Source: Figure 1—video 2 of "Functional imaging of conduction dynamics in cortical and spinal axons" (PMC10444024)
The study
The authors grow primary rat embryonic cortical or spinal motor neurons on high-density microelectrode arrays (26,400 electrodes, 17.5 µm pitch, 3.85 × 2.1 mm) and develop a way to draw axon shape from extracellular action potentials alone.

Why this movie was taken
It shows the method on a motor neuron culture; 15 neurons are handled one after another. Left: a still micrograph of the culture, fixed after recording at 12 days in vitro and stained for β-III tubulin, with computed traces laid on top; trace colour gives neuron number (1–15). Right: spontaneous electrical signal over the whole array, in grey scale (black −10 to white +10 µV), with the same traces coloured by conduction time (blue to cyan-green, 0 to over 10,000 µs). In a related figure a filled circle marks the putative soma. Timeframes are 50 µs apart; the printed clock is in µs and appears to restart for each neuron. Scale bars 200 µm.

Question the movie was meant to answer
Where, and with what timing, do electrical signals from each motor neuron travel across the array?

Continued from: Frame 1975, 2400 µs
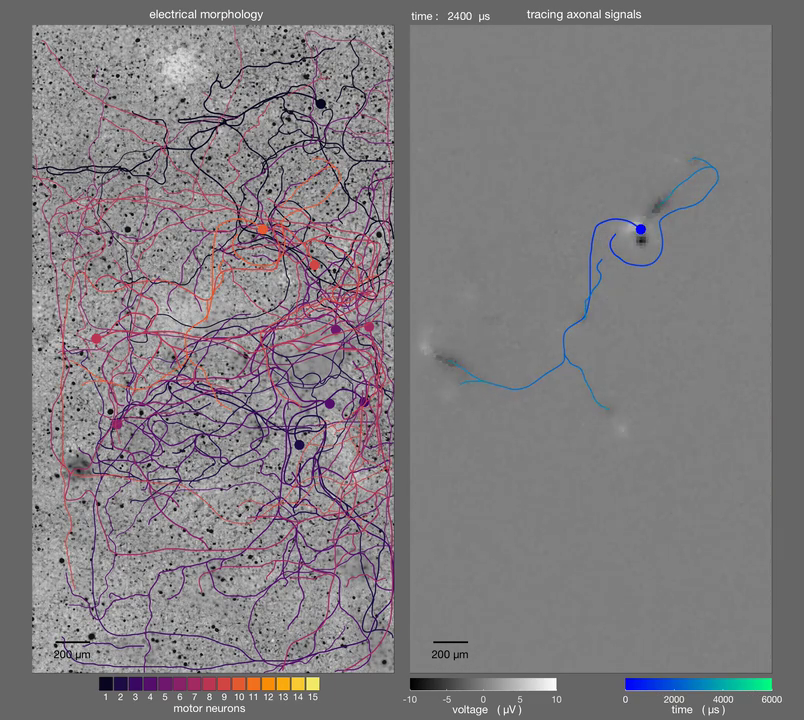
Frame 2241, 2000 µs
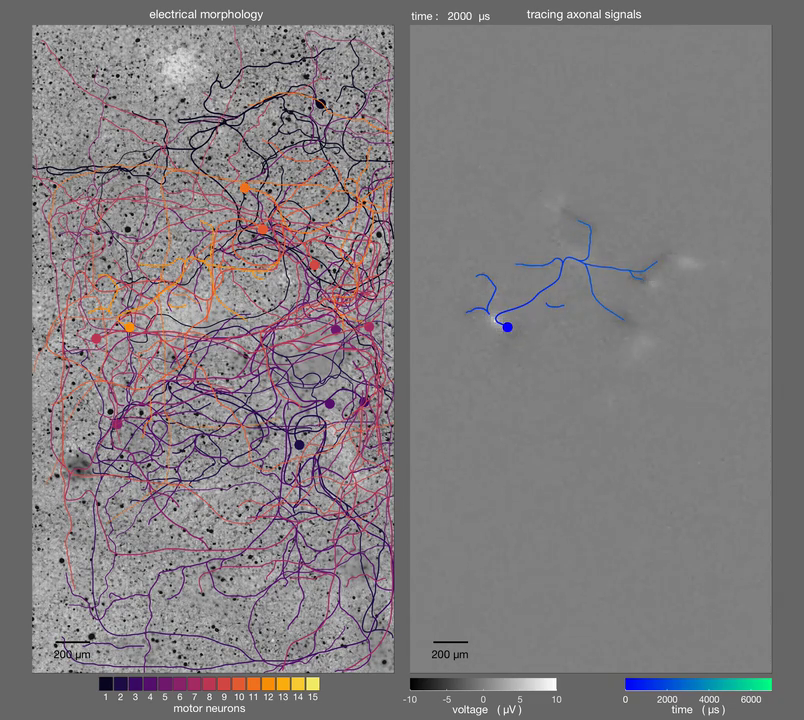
Neuron 10's spike finishes, and neuron 11, about 260 µm away, conducts fastest so far. Its axon carries the spike about 0.8 mm by 800 µs, fans out at the array edge, then sends a strong sink back past its own soma at about 1 m/s. Near 4000 µs that signal divides: the branch turning across the array still averages about 1 m/s and keeps a strong sink with positivity ahead, while the straight branch drops to about 0.55 m/s and weakens. A thicker first daughter would explain both differences.

Neuron 11's soma is strongly positive at 800 µs and compactly negative at 2900 µs, as neuron 10's was at 2400 µs. Neither cell shows a second axonal sink afterwards, weakening the second-spike explanation; filtering or a slow somatic current remains possible.

Neuron 12 now fires. Its axon forks, and by 2000 µs several tips conduct at about 0.55 m/s, led by positive patches. Its soma had shown no time-locked spike when neuron 11's signal passed roughly 200 µm away.

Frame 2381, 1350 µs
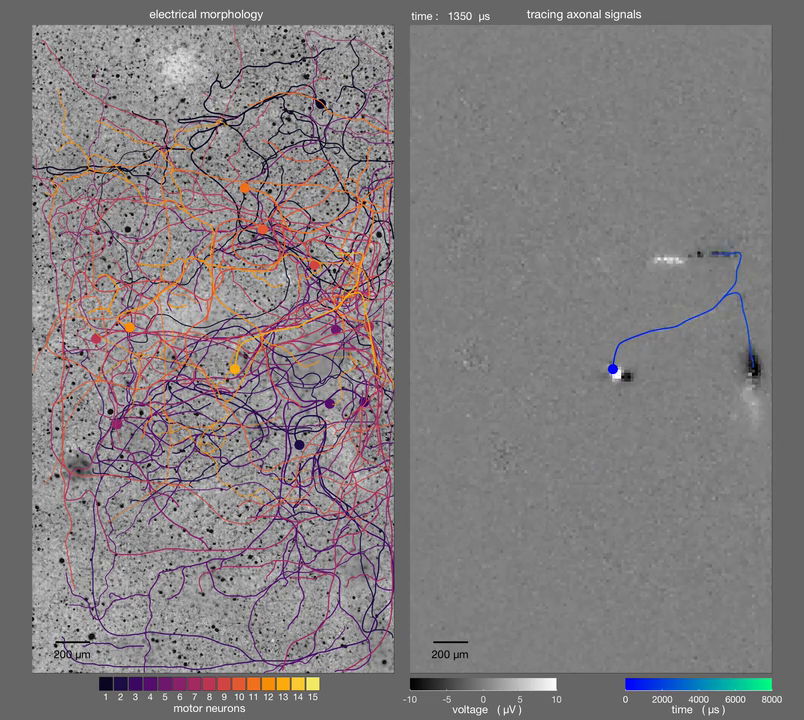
Neuron 12's spike finishes and neuron 13, about 0.65 mm away, sends its spike through a single axon that then forks. By 1350 µs both branches have carried it about 1.3 mm, at 0.9 to 1 m/s, among the fastest here. At 150 µs a positive patch already lay on the path the spike then took, again as local-current spread predicts. The noisier background probably means fewer spikes were averaged.

Neuron 12's returning branch passed its own soma at about 0.35 m/s from 4400 to 5600 µs, against about 0.5 m/s before it gave off side branches, consistent with thinner daughters. Another branch ran within roughly 60 µm of neuron 13's soma without a visible response, although averaging could hide a jittered one.

Neuron 12's soma region went from positive at 2000 µs to compactly negative at 3200 µs and weakly positive at 4400 µs. This alternation, with no second axonal sink, favours filtering over a second spike, as does neuron 13's roughly inverted pattern at 1350 µs.

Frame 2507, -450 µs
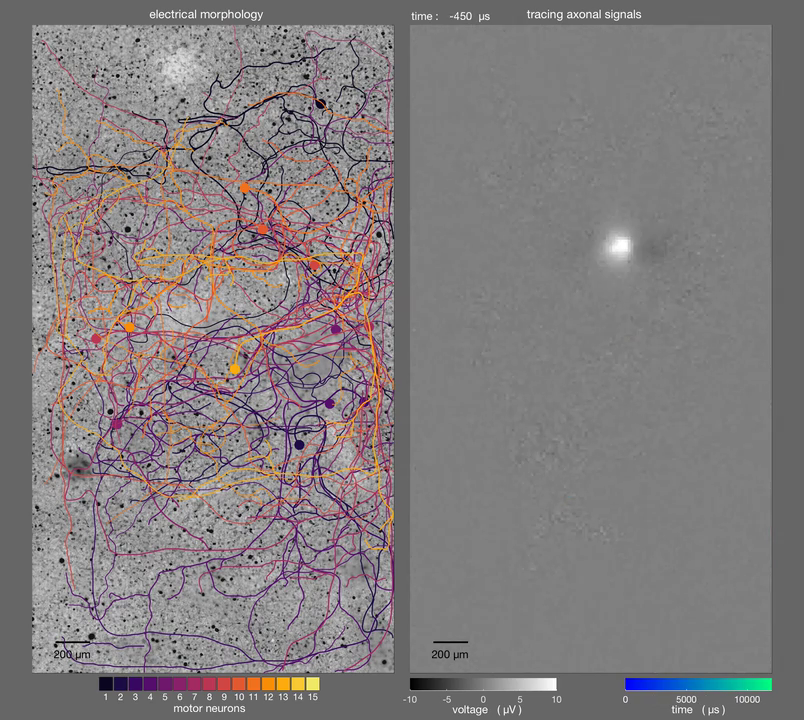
Neuron 13's spike runs to completion by two long routes that finally meet, and a fourteenth neuron begins to fire. One branch conducts at about 1 m/s until 2250 µs, then forks and averages about 0.6 m/s. The other keeps about 1 m/s to 3450 µs before dropping to 0.6 to 0.7 m/s, so each slows only after giving off side branches, again consistent with thinner daughters. The second route's parallel late branches reach the first route's territory by about 6450 µs, some 3 ms after the first signal. This late sink fills the area positive at 5550 µs, and separate neighbouring axon branches explain it better than a closed loop.

Neuron 13's soma pattern inverts again by 2250 µs, then fades, supporting filtering.

Neuron 14's putative soma region, about 160 µm from neuron 10's, is positive at −450 µs with no conduction yet. Its weak negative flank probably reflects filtering. Neuron 13's axon passed roughly 70 µm away without a soma-sized response there.

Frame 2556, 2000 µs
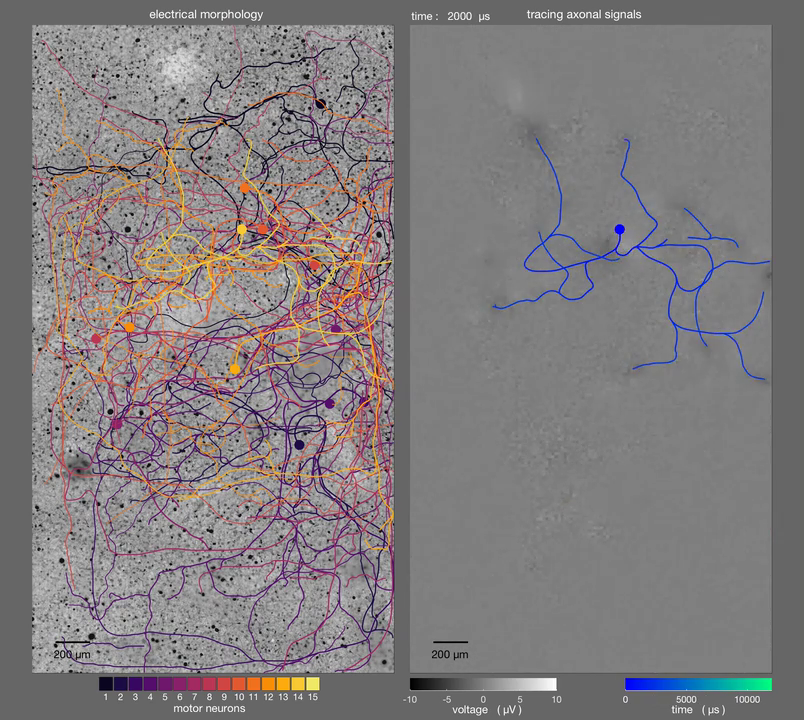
Neuron 14 fires and spreads its spike into two opposing axonal arms that divide close to the soma, with about ten tips conducting across 1.6 mm by 2000 µs. The strongest sink at 200 µs lies about 90 µm from the marked soma, on the first stretch of axon. What I called the putative soma region is therefore probably dominated by the initial segment.

Path shape and branching both seem to affect speed. One arm conducts at about 0.9 m/s, drops to about 0.6 m/s around a hairpin with a fork just beyond, then recovers to about 0.8 m/s. The opposite arm reaches about 1 m/s before 1400 µs, then forks near the array edge and averages about 0.7 m/s, consistent with thinner daughters. In both arms, sinks move into the places where positive patches lay 300 µs earlier.

The proximal region turns positive again at 1100 to 1400 µs, again favouring filtering. A faint sink there at 2000 µs may belong to a collateral returning toward the soma.

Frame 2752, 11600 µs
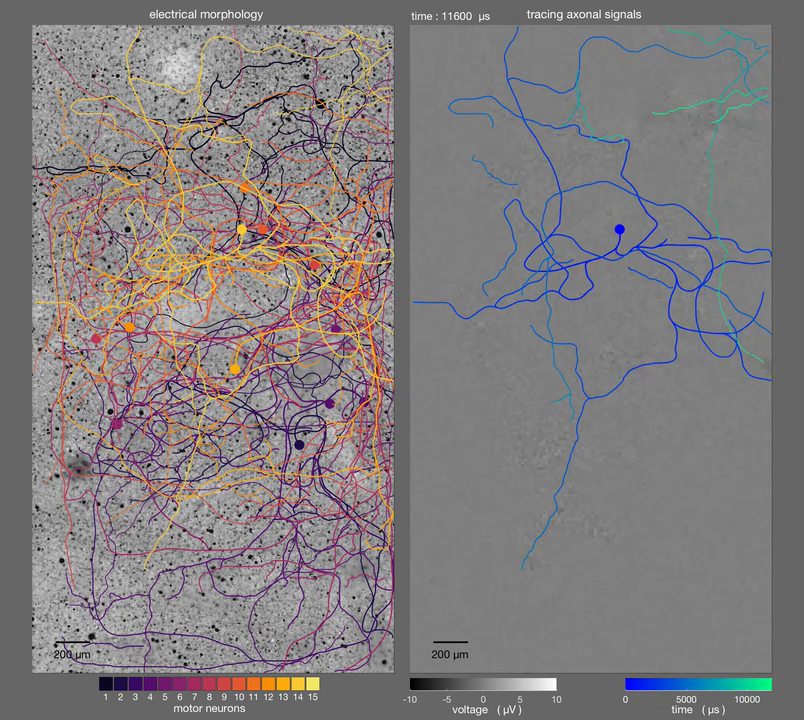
Neuron 14's spike completes most of its arbor and, by 11600 µs, survives only in late branches within neuron 1's territory. The branch crossing the array's end conducts at about 0.7 m/s until 3500 µs and 0.6 m/s to 5300 µs, then divides near the corner. One daughter carries the spike back down the array at about 0.4 m/s; at 10100 µs its sink still has a positive patch ahead, on the path it then takes. Repeated division into thinner daughters would explain this stepwise slowing.

The strong sink at 3500 µs lies on a branch running away from the soma, and probably continues the collateral suspected at 2000 µs. The soma region's negativity at 3500 µs cannot be that passing front and again favours filtering.

Other branches return from the edge past neuron 1's putative soma, where positivity at 10100 µs gives way to faint, broad negativity. Arriving axonal fronts explain this best, though a jittered response of neuron 1 is possible.

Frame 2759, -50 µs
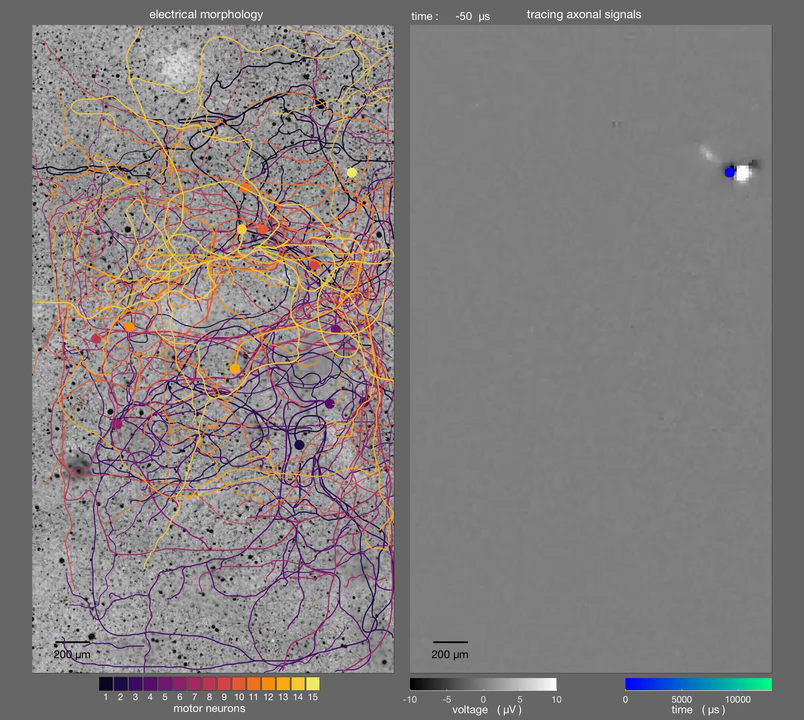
Neuron 14's spike has ended: its branches gain no further length after 11600 µs, and by 11900 µs the faint negativity near neuron 1's soma is gone. Such brevity fits arriving axonal fronts, though it cannot exclude a jittered response of neuron 1.

The fifteenth and last motor neuron, about 0.7 mm from neuron 14's soma and roughly 100 µm from one of its late branches, is now starting its spike. At −50 µs a compact sink lies at the marked soma, between a strong positive region about 90 µm across and a weak positive streak roughly 170 µm away on the opposite side. This resembles neuron 7, so the marker probably sits near the initial segment. Inward sodium current there would draw outward current from the uninvaded soma and dendrites and from the axon ahead. If so, the axon should leave along the weak streak, away from the nearer array edge. Filtering could still strengthen the positivity and explain the weak negative far flank.

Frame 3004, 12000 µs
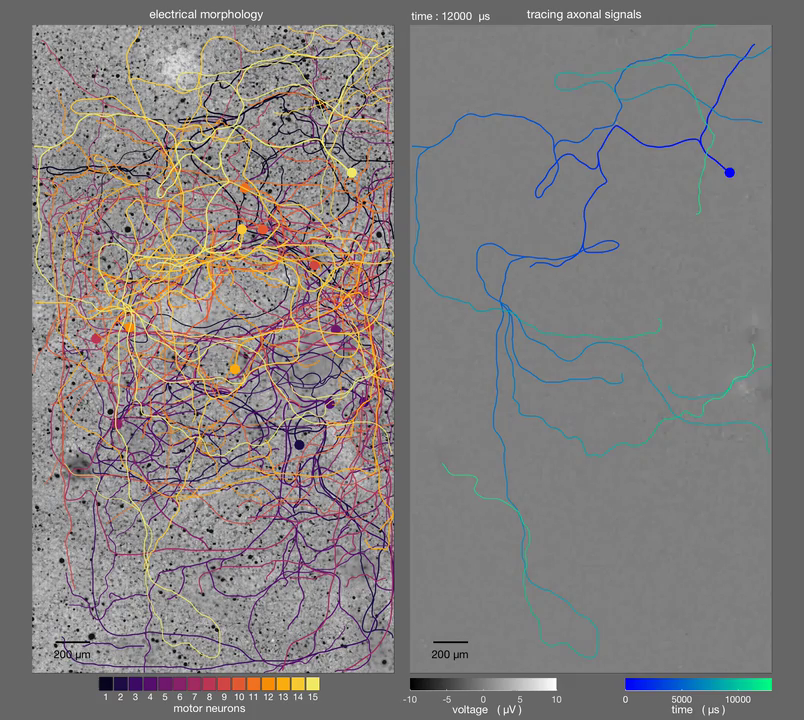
Neuron 15's axon leaves along the weak positive streak, as predicted, supporting a marker near the initial segment. The region on the far side stays positive at 300 µs, then turns strongly negative at 600 to 900 µs, over 0.6 ms after the first sink; this is probably the spike invading the soma backward. That region is positive again to 2100 µs and negative near 3000 µs, which may reflect filtering or potassium current.

One branch runs to the nearer edge; the other carries the spike about 1.2 mm by 1800 µs, at roughly 0.65 m/s. A branch of this axon then turns back and crosses the early trunk. The strong sink just beyond that crossing at 3900 µs comes over 2 ms after the trunk fired there, so it fits this returning branch better than a direct side branch.

Another route fans out into near-parallel daughters. Its downward branch averages about 0.6 m/s to 6000 µs and 0.5 m/s to 8100 µs, then loops back beside itself. A branch that skirted the opposite edge crosses the fan milliseconds later, at about 0.4 m/s. Thinner daughters would explain the slowing.

Signals apparently re-enter from outside the array, and one returns within about 150 µm of the soma. At 12000 µs weak late activity persists near the edge.

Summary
Fifteen rat spinal motor neurons, treated one at a time on a clock that restarts for each cell, send spikes through long, branching axons that the β-III tubulin mat alone cannot resolve. Inward current begins close to the marked soma, probably at the initial segment: around −50 µs in neuron 15, 50 µs in neuron 7 and 100 µs in neuron 3. This fits cultured cortical neurons, where the largest signal comes from near the initial segment (PMC4980679). A negative sink then runs down the axon. Positive patches often lie where it goes next, as expected if local current brings the next membrane to threshold.

Spikes divide at forks and travel at about 0.5–1 m/s in main axons, often 0.25–0.5 m/s in late branches. Neuron 3's axon instead carries its spike about 6.5 mm by 7600 µs without overall slowing. Distal branches fire many milliseconds after the soma; neuron 1 is near baseline by 11700 µs, while neuron 15 still has weak activity at 12000 µs. The lengthening traces show conduction, not growth, and the arbors overlap extensively.

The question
The movie answers this partly: clearly for strong branches, less so elsewhere. The 1300 µs frame (neuron 3), 650 µs frame (neuron 7) and 1350 µs frame (neuron 13) show sinks advancing along defined paths at measurable times. The 12000 µs frame (neuron 15) gives nearly a whole arbor with its timing, including distal branches reached about 10 ms after the soma.

Several limits remain. Axons apparently leave and re-enter the array, thin tips fade below noise, and crossings can be ambiguous. Around the soma, all fifteen cells run through much the same fading alternation: positive before the spike, negative at the spike, positive near 1–1.5 ms and negative near 2.5–3 ms. Cortical neurons in the companion movie do the same, so filtering probably shapes much of it. The traces come from the same voltages and cannot be matched to single stained axons here. Transmission between neurons is not shown.

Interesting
1. Spikes often slow after forks, as in neurons 8, 13 and 14. In neuron 11 one daughter keeps about 1 m/s while its sibling drops to about 0.55 m/s. Unequal thinning is the likely cause; I am fairly confident of the slowing, less of the cause. Electron microscopy of the recorded branches could relate diameter to speed, and sodium-channel staining could test the alternative.

2. Several axons carry the spike back near their own soma milliseconds later (neurons 3, 7 and 8), and a late front in neuron 8 runs back along its own earlier trunk. This could permit delayed self-synapses, but may just reflect axons confined in a dish. The return is clear; the self-synapses are speculative. Single-cell filling with synaptic staining, then patch recording with synaptic blockers, would test it.

3. In neuron 7, part of the early sink moves away from the axon at about 0.2 m/s while the axonal front runs at about 0.6 m/s. In neuron 15 the far side of the marker turns strongly negative over 0.6 ms after the first sink. Both are probably backward invasion of the soma and dendrites; I am moderately confident. Ankyrin-G and MAP2 staining would place the initial segment and dendrites, and local tetrodotoxin with less-filtered recording would test the interpretation.

